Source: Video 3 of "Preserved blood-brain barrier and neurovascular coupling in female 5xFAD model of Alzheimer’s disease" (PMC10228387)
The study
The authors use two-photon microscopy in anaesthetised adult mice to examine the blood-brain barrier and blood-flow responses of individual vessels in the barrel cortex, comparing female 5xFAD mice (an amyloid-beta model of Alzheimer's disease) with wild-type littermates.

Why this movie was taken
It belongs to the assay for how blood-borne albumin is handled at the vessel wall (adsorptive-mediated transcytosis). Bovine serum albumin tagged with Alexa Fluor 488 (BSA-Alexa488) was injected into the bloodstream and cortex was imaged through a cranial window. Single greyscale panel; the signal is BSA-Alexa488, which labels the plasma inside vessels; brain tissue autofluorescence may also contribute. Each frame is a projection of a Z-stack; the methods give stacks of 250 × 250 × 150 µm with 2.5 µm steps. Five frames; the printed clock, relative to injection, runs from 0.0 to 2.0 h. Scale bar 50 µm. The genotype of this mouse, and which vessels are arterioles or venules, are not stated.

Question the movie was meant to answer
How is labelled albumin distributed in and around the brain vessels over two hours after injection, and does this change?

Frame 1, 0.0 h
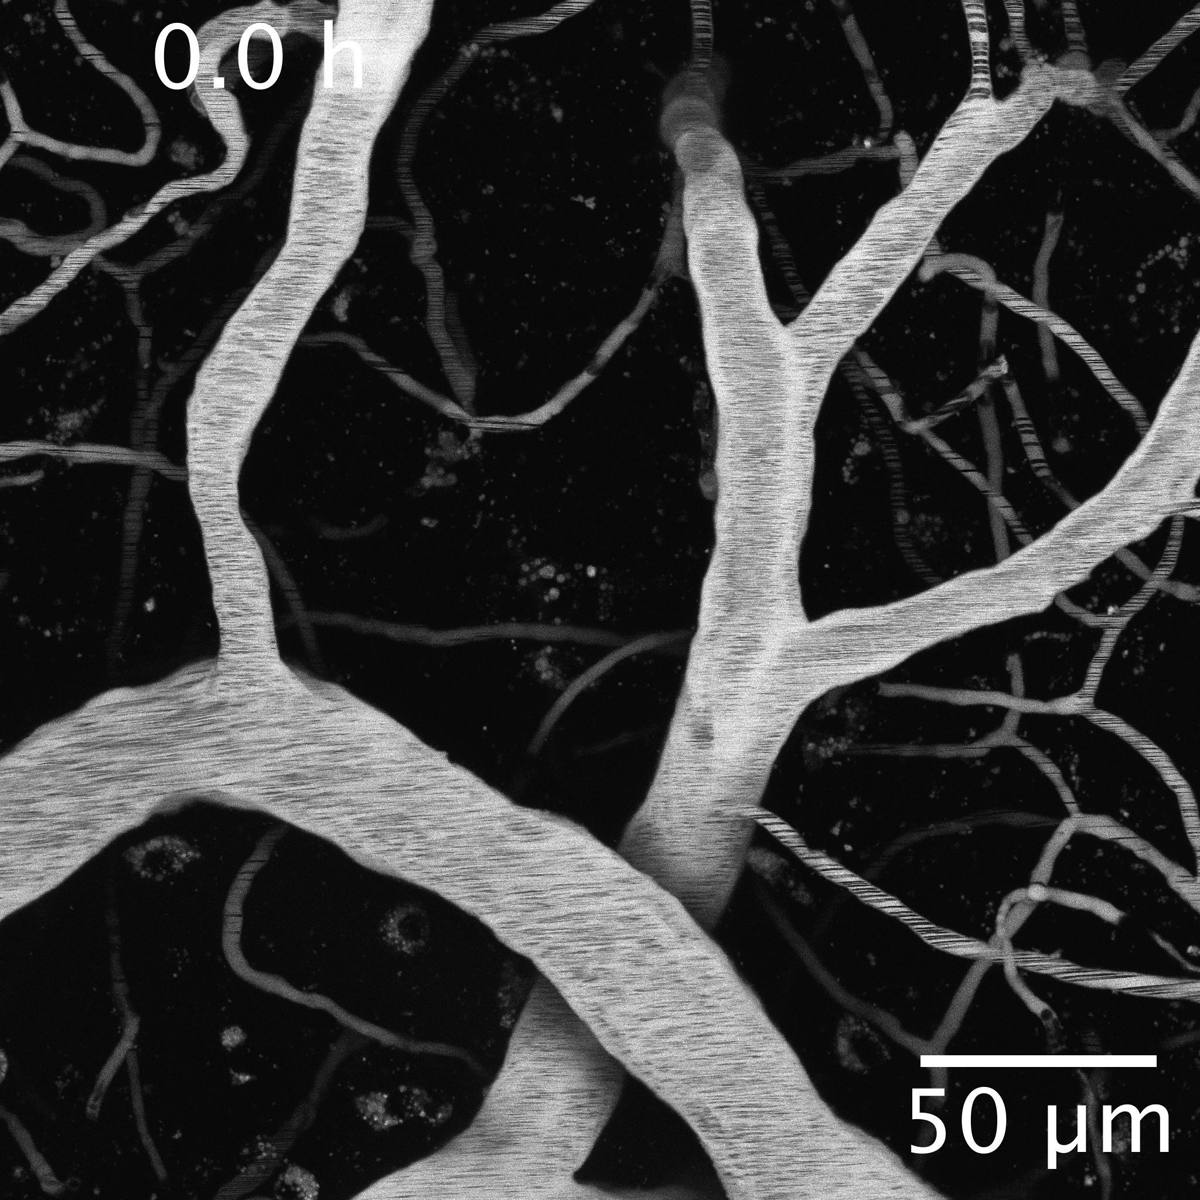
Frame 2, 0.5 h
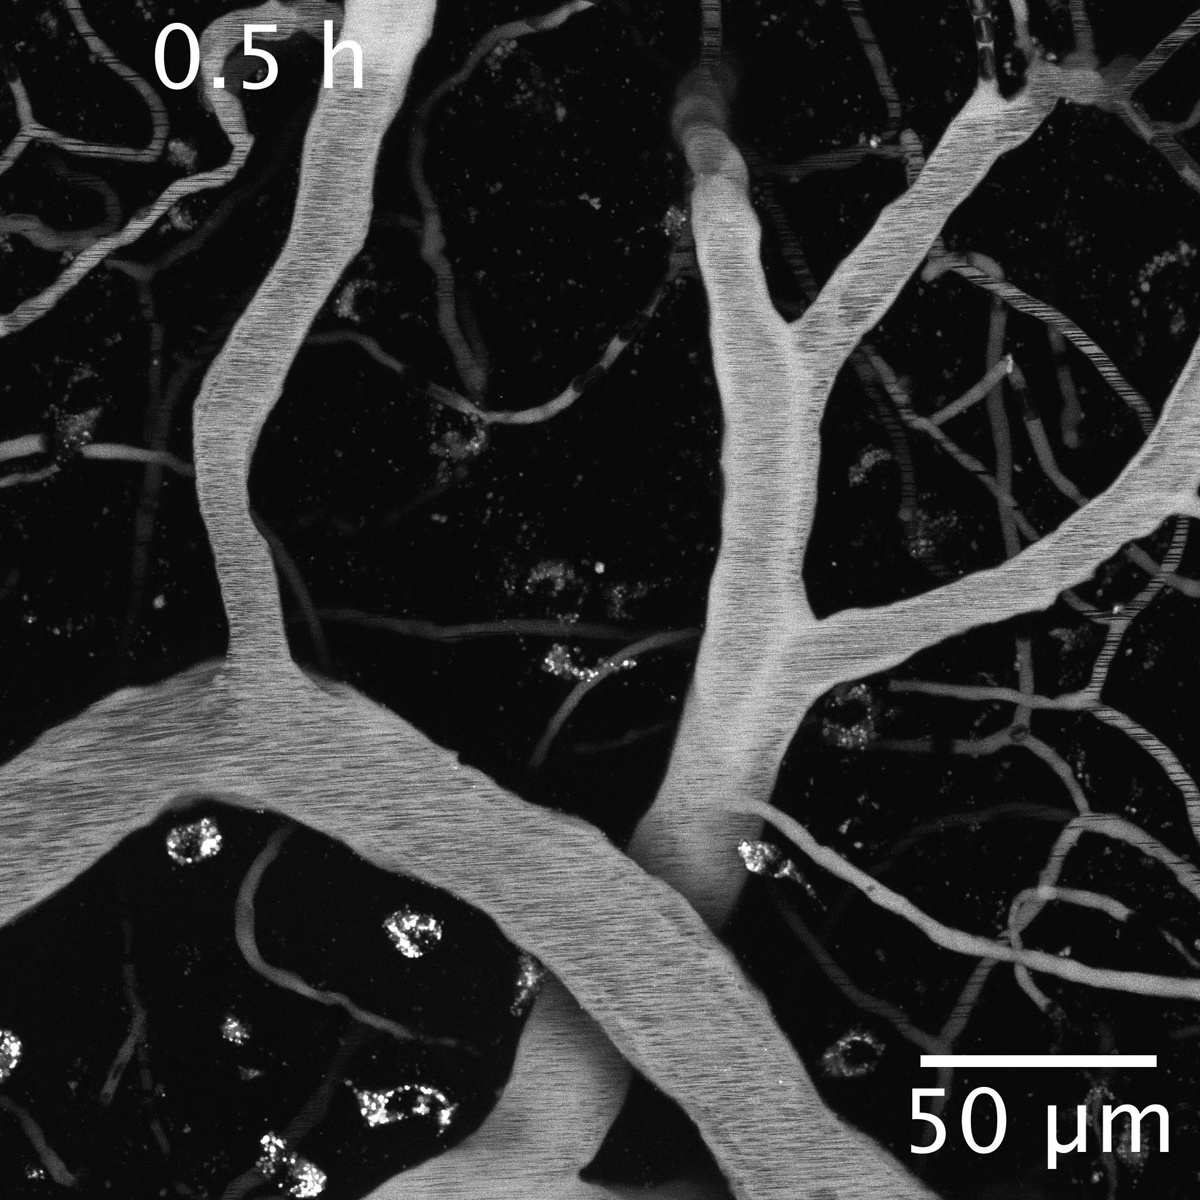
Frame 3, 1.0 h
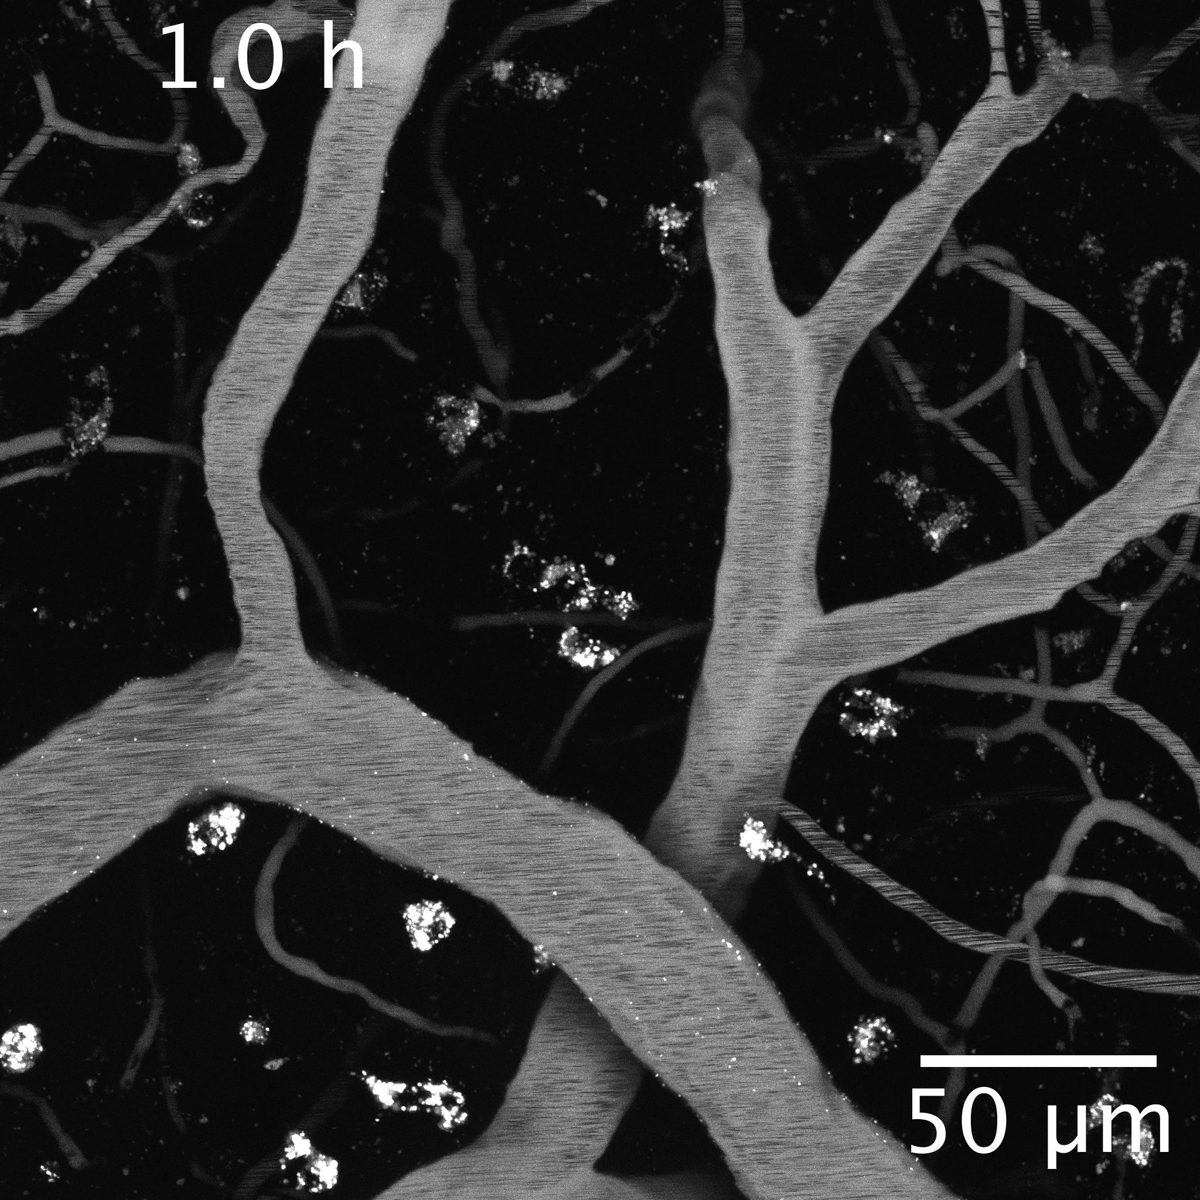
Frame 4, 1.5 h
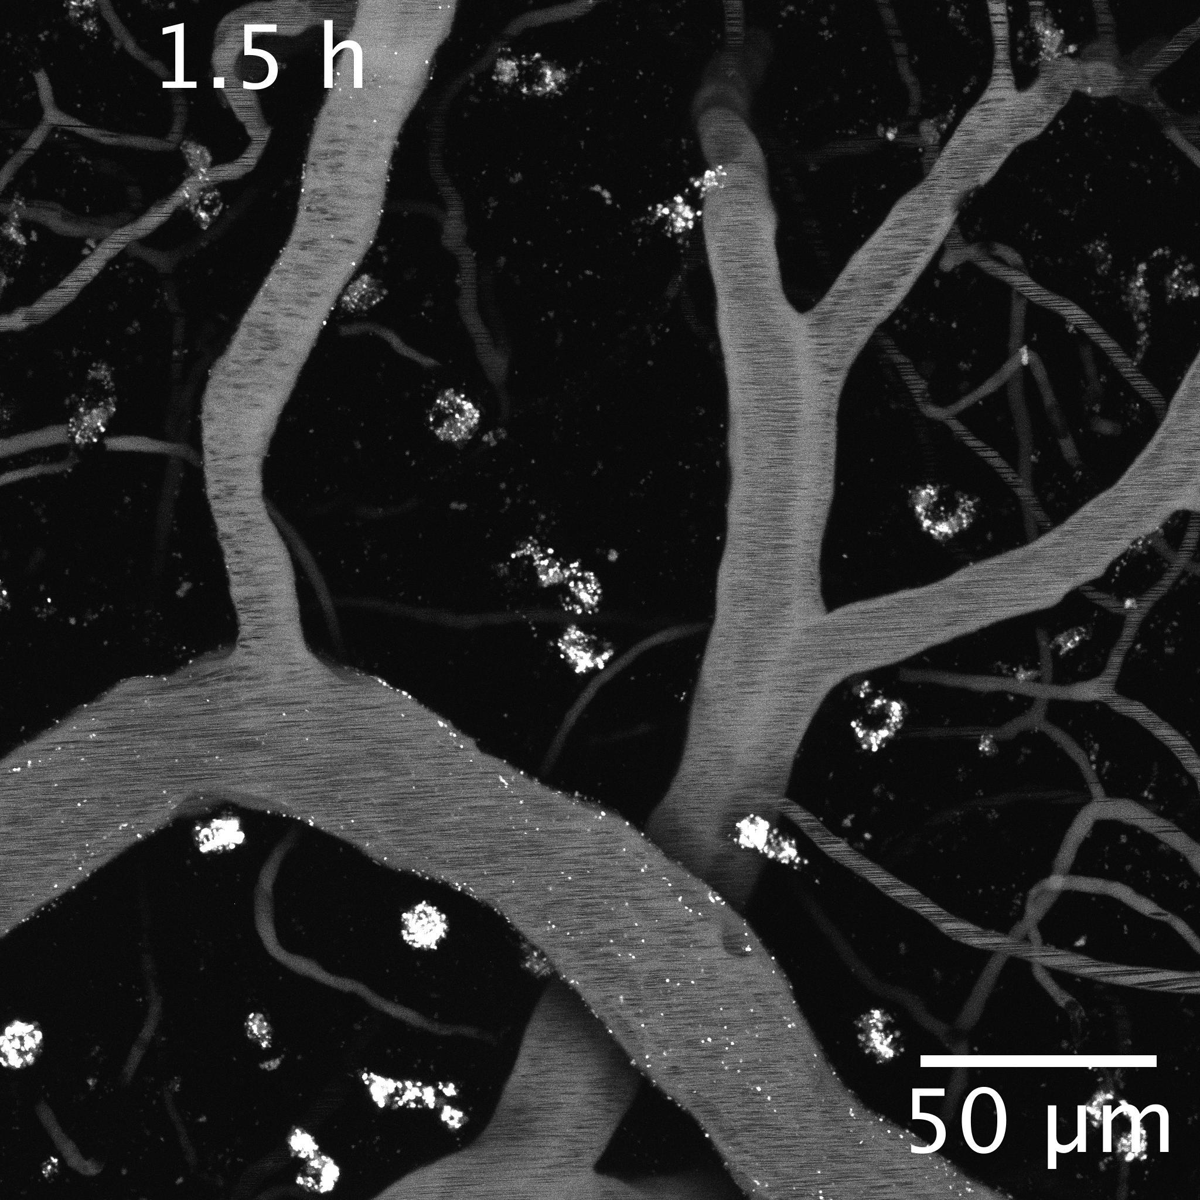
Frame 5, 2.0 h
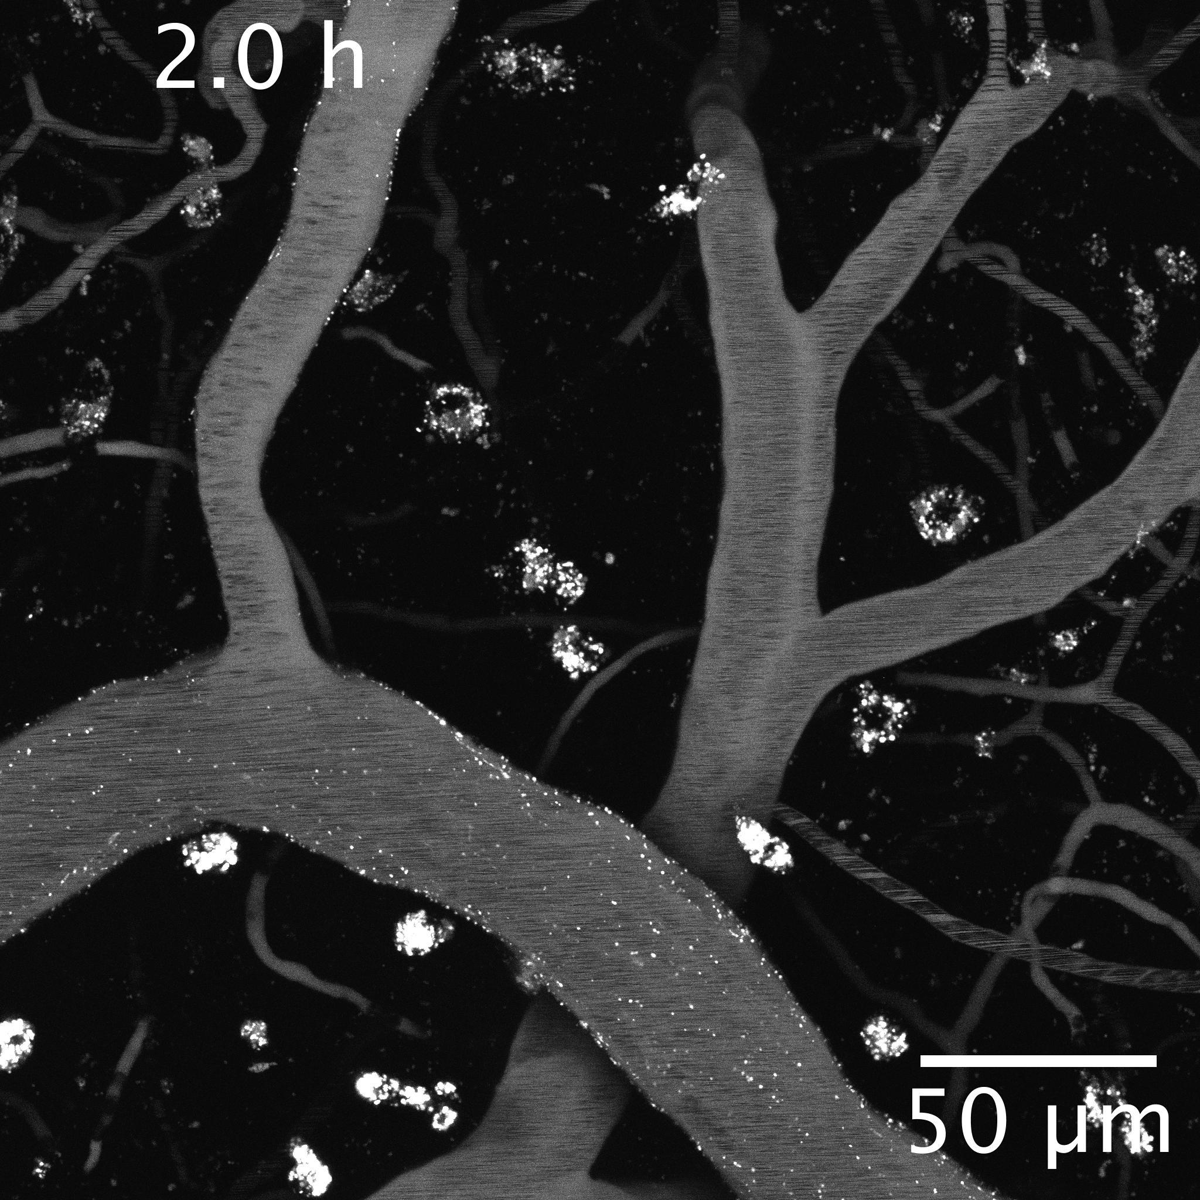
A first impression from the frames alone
Neighbouring surface vessels sharing the same plasma differ strongly in wall albumin puncta. Seen: puncta are few on the broad vessel at 0.5 h, clear at 1.0 h and crowded at 1.5-2.0 h, both at the rim and across the face. The forked vessel stays nearly bare, including its stretch below the crossing. Tracer concentration and mouse are shared, so endothelial uptake, retention or degradation probably differs by segment. Inference: the broad vessel may be an arteriole and the forked one a venule, because the forked vessel has plasma seams below its forks. Depth may also contribute, since the forked vessel partly runs underneath.

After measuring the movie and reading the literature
One brain surface vessel takes up more albumin
Over two hours, bright specks of injected albumin crowd the wall of one surface vessel, probably an artery branch, and stay almost absent from its neighbour, probably a vein, an average difference that the authors already report across mice.

What could not be tested comes first: flow direction, smooth muscle, depth sections and further fields are all missing. The claim therefore covers one pair of neighbouring vessels in one mouse, and vessel type and cause are inferred.

Albumin in the blood is slowly taken into vesicles by the cells lining brain vessels, seen as bright dots on the wall. The first reader noticed that two neighbouring vessels differ. They do. At two hours the broad trunk carries 168 dots on its face and 138 at its rim; the forked trunk carries none, its two limbs four in all, its stretch under the crossing none. So 4 of 4 forked segments are nearly bare. The trunk's face count grows from 0 to 26, 84 and 191 at 1.0, 1.5 and 2.0 h. At 0.5 h it is not above noise. With a very loose threshold weak peaks also appear on the fork's rims, so faint loading there cannot be excluded.

Masking is unlikely. Plasma is about equally bright in both vessels. Copied trunk dots are found again 85-98% of the time on the forked vessel's faces and 91-98% on its rims, where 77 were expected on the forked trunk and none was seen. This assumes dots of equal brightness.

Bright seams start at both fork apexes and run down the forked trunk, as when streams merge, so it is probably a venule; the broad vessel, crossing above without a seam, is probably an arteriole.

The paper already states that transcytosis is more prominent in arterioles than in capillaries and venules, plots it in Figs 2H and 3B and tests it in Fig. S5. The movie is a strong single example. It is not a rule: in Fig. S7 untreated control mice have similar low densities in both vessel types, and in Video 4 both of two vessels are dotted, 1.6-fold apart. Earlier wild-type work cited in support found that density fell with diameter regardless of type (PMC6877292).

What is left is that the branch of the broad vessel carries less than its trunk: rim 30 against 80 per 1000 um2, in the same order at all five thresholds, with 89% of dots detectable. This also counts against type alone setting the density. One trunk and one branch make this a lead only, and the paper's averages show no such step between pial and penetrating arterioles. Whether uptake, retention or breakdown differs is untested. The observation is true and already reported, so the score is low.

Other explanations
Vessel-to-vessel or patchy variation not tied to type, or swapped identities. For: one pair only; no label; branch sparser than trunk; S7 controls show no type difference; both vessels in Video 4 dotted. Against: seams below the forks and the pooled direction in Fig. S5. About 14%.

Depth, attenuation or projection masking. For: the forked vessel passes beneath. Against: matched lumen brightness, 85-98% recovery on faces and 91-98% on rims. The test assumes puncta would be as bright there; no z-planes are available. About 3%.

Autofluorescence or streak noise. For: specks without tracer; rim edge noise at low thresholds. Against: trunk face counts rise from 0 to 191 while plasma dims. About 1%.

Diameter rather than type. Median widths: trunk 33.8, forked trunk 22.0, branch 16.8 um. For: the widest vessel is the densest. Against: the narrower branch is dotted while the wider forked trunk is bare, and PMC6877292 reports density falling with diameter in wild type. About 2%.

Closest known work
PMC10228387 (source, opened), the nearest. Same: assay, time course, arterioles exceeding venules. Differs: averages across mice, not neighbours in one field; smaller contrast. Left as new: only the size of the contrast in one field and the trunk-to-branch difference.

PMC6877292 (eLife 2019, opened). Same: BSA-Alexa488 puncta by vessel type over 120 min; ApoM loss raises them only in pial and penetrating arterioles. Differs: wild-type density was highest in capillaries and fell with diameter regardless of type, so it does not itself show a wild-type arteriole excess.

PMC13661524 (Nat Commun, opened as passages). Same: BSA puncta by vessel type; introduction calls arterioles moderately active. Differs: its own wild-type AMT was uniformly low in all types; the pial increase in R6/2 was about 4-fold in both pial arterioles and pial venules.

PMC8257611 (abstract in search only). Opposite pattern for transferrin-receptor nanoparticles: capillaries and venules, not arterioles.

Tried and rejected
A first count with a median-filter background gave a zero standard deviation and thousands of negative peaks in some segments; redone. Fixed-threshold rim counts at early times were edge and streak noise, 63-107 per 1000 um2 at 0 h in 5 of 6 segments; time courses use lumen-relative thresholds. At the loosest relative threshold the forked trunk has 4 rim peaks at 2.0 h and the limbs 17 and 10, against 2, 15 and 9 at 0 h, so no rise is claimed. Puncta at 0.5 h could not be separated from noise. Trunk density per full wall surface (1.44 per 100 um2) exceeds the paper's plotted arteriole values; counting rules differ and no claim is made. Other searches found nothing closer.

